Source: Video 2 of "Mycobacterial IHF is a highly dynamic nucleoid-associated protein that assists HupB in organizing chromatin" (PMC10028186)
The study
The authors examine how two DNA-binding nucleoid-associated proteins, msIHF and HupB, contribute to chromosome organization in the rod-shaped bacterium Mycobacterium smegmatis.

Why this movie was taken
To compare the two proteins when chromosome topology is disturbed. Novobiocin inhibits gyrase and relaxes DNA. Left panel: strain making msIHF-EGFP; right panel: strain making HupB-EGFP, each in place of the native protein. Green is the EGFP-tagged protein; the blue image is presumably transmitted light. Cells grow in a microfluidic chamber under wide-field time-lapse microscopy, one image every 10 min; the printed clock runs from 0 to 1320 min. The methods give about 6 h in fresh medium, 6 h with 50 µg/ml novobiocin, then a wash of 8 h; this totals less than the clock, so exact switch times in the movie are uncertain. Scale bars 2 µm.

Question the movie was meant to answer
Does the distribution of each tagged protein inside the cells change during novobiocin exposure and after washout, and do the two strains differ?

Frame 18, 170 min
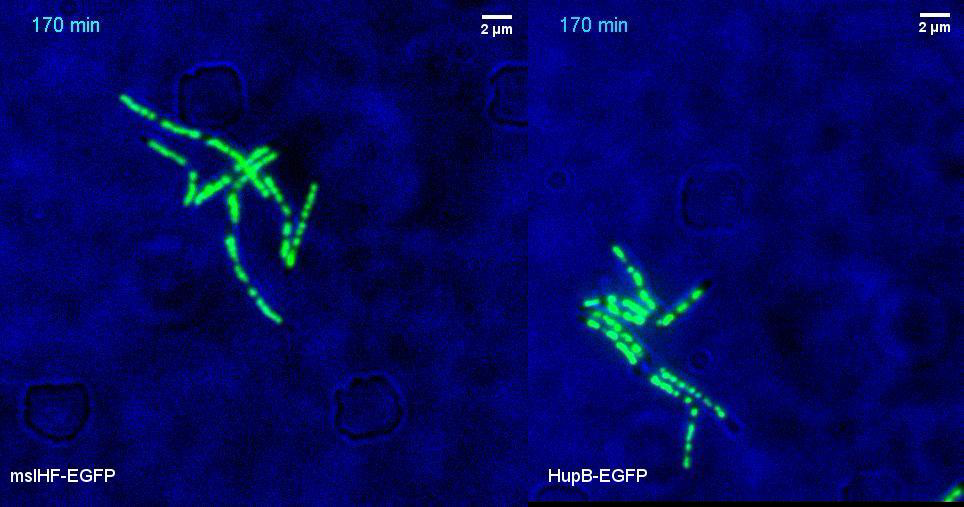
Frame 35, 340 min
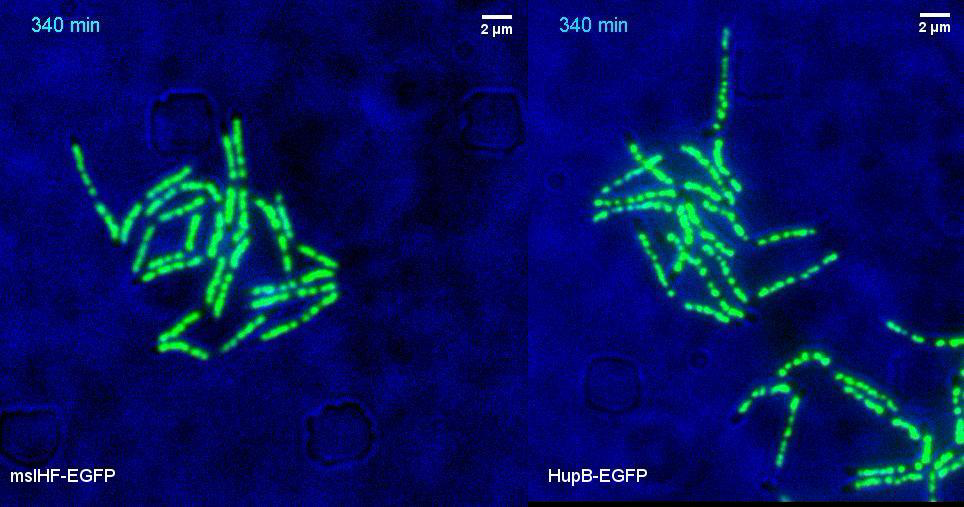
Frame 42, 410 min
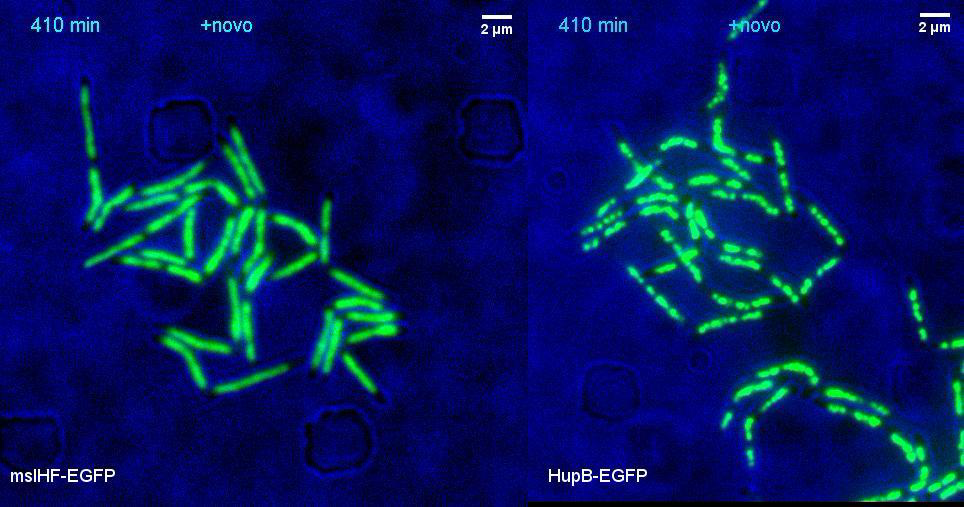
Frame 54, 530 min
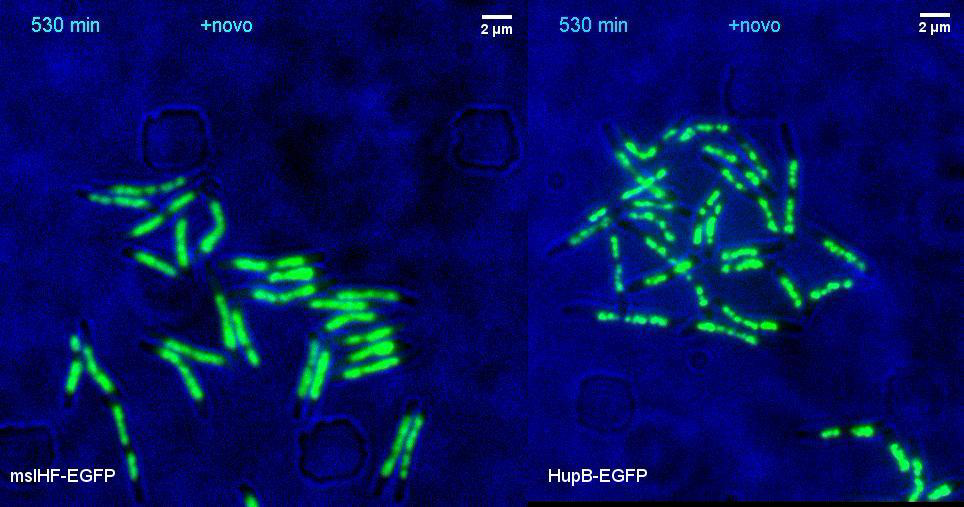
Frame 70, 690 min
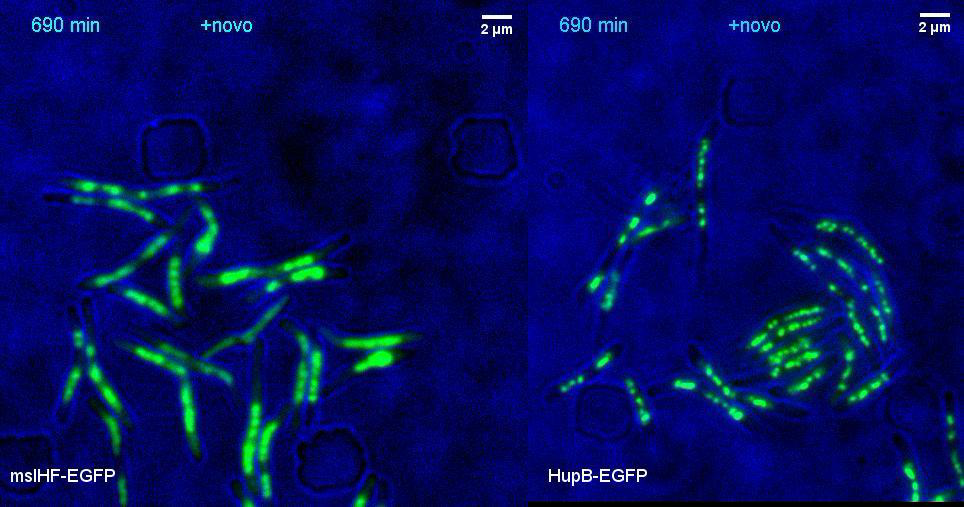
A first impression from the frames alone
Two response speeds: msIHF beads merge within about 20 min, while HupB coarsens more slowly. Seen: msIHF rods are beaded at 360 min, largely merged at 370 min, nearly smooth by 380 min, and about a fifth wider by 410 min. HupB is still finely beaded at 370 min and becomes coarser and less regular by about 410-450 min. Established: novobiocin blocks gyrase, and topology should change before replication arrest alters chromosome content. Inference: msIHF may report a fast topological change such as domain loosening or altered binding, and HupB a slower change such as stalled replication or nucleoid reorganization. The different onsets say more than the difference in final pattern. A small focus shift at 370 min in the msIHF field is a serious alternative, because soft focus at 1090 min also smooths msIHF beads.

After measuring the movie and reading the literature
MsIHF beads vanish fast; HupB timing unclear
When novobiocin, which blocks DNA gyrase, reaches mycobacteria, the msIHF protein loses its string-of-beads pattern within about 20–40 minutes, while HupB changes less and partly recovers under the drug, and this movie cannot settle whether HupB also reacts more slowly.

What this movie cannot do comes first: with one field per strain, 10 min images and separate chambers or fields, it cannot show that two proteins respond at different speeds. My measures also disagree about HupB.

The msIHF half of the observation holds. The drug label appears at 350 min. Smooth rod segments go from 5 of 24 at 360 min to 14 of 24 at 370 and 16 of 23 at 390. Contrast falls 45% between 360 and 390, more than in any of 13 pre-drug steps or 54 steps of untreated Movie 1. Rods widen by about 13–17%. Defocus strong enough to do this would leave rods much wider and softer-edged than they are. Figure 2A repeats the loss at 20 min, and adding amsacrine does not smooth the beads.

HupB changes less, and when is unsettled. Averaged over the field, bead number and blob density fall by 30% and 46% by 390 min, beyond 13 of 13 pre-drug steps. Counted by segment, only 11 of 33 are smooth at 390 against 7 of 30 before; a significant rise comes at 430 (17 of 30), as the first reader said. Half-time delays range from about -9 to +26 min across measures; all intervals include zero and some reach 50 min. Mild blur with slight brightening reproduces most of the HupB change except its peak count, although Figure 2B shows fusion by eye at 20–30 min. Bead numbers return by 490–610 min in the drug.

What is seen is fast, extensive msIHF smoothing and a smaller HupB change. What is untested is cause: supercoiling, binding and replication were not measured during treatment. Splitting the two into topology and replication is therefore a guess, about 15%; a lag for any reason is near even odds.

The source paper already reports msIHF loss at 20 min and irregular, still distinct HupB foci. The nearest other paper opened found HupB beads preserved in novobiocin. What remains is a possible transient HupB dip, weakly supported. Deciding needs both proteins in one cell, minute-scale z-stacks, and several chambers.

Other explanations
1. Two response speeds with different causes (topology for msIHF, replication for HupB), about 15%. For: HupB smooth segments rise significantly only at 430–450 min (17 of 30, 19 of 36); msIHF at 370. Against: field-average HupB peaks and blobs move by 390, and every delay interval includes zero. Replication was not imaged.
2. A HupB lag without two causes (drug arrival, entry, strain sensitivity), about 30%. For: separate fields, one per strain; most point estimates 5–25 min positive. Against: nothing direct; not testable here.
3. Shared time scale, different extent, about 40%. For: peak and blob plateaus near 390 in both. Against: segment counts at two of three cut-offs give +18 and +26 min.
4. HupB change largely mild defocus and clipping, about 15%. For: contrast, width, edges and blobs are nearly reproduced by blur plus gain; bead counts recover by 490–610 min in drug. Against: peak count too low for it; Figure 2B fuses too; no pillar step.
5. msIHF smoothing is defocus, below 5%: see blur, pillar and repeat evidence.
Detection bias also matters: msIHF beads start shallower; equal blur 2.5 px removes 72% of msIHF blobs and 59% of HupB blobs, so msIHF can look faster to the eye.

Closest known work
PMC10028186 (opened, source): same movie; msIHF bead loss at 20 min, irregular HupB foci. It differs in giving no HupB timing or counts.
PMC6761567 (opened in part): nearest other paper; M. smegmatis HupB-EGFP in novobiocin (n=100), beads preserved, foci further apart, nucleoid extended. It has no msIHF and, in the passages read, no onset time for novobiocin. Its preserved beads fit the HupB recovery by 490–610 min here.
PMC3724605 and PMC9875019 (not opened, abstracts only): mIHF compacts DNA by bending; gyrase/topoisomerase I balance and compaction in pneumococcus.
Left as new: only an unrepeated, partly optical-looking early dip in HupB bead density.

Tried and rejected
My first reading, that both proteins change nearly together, was weakened by the segment count and by the HupB blur and clipping simulation, and is no longer the headline. The unsaturated-only HupB subset has 1–11 segments per frame in 360–450 min and swings from 1.65 to 4.84 peaks per 100 px, so it cannot decide. Segments with at most one peak do not show a clear step by 390 in either strain: msIHF 15 of 24 → 16 of 23 (25 of 27 only at 410), HupB 15 of 30 → 19 of 33; these are confounded by segment length. HupB peaks also drift down before drug, 6.0 at 270 to 5.1 at 360, and msIHF 4.5 to 3.15. msIHF blobs partly recover in drug too, to 2.07 at 610. The 1090 min soft frame was a weak focus control (contrast 0.063 → 0.060), so synthetic blur was used. Segment width in a check was too noisy. Movie 3 is a drug-free hupB deletion, visual reference only.

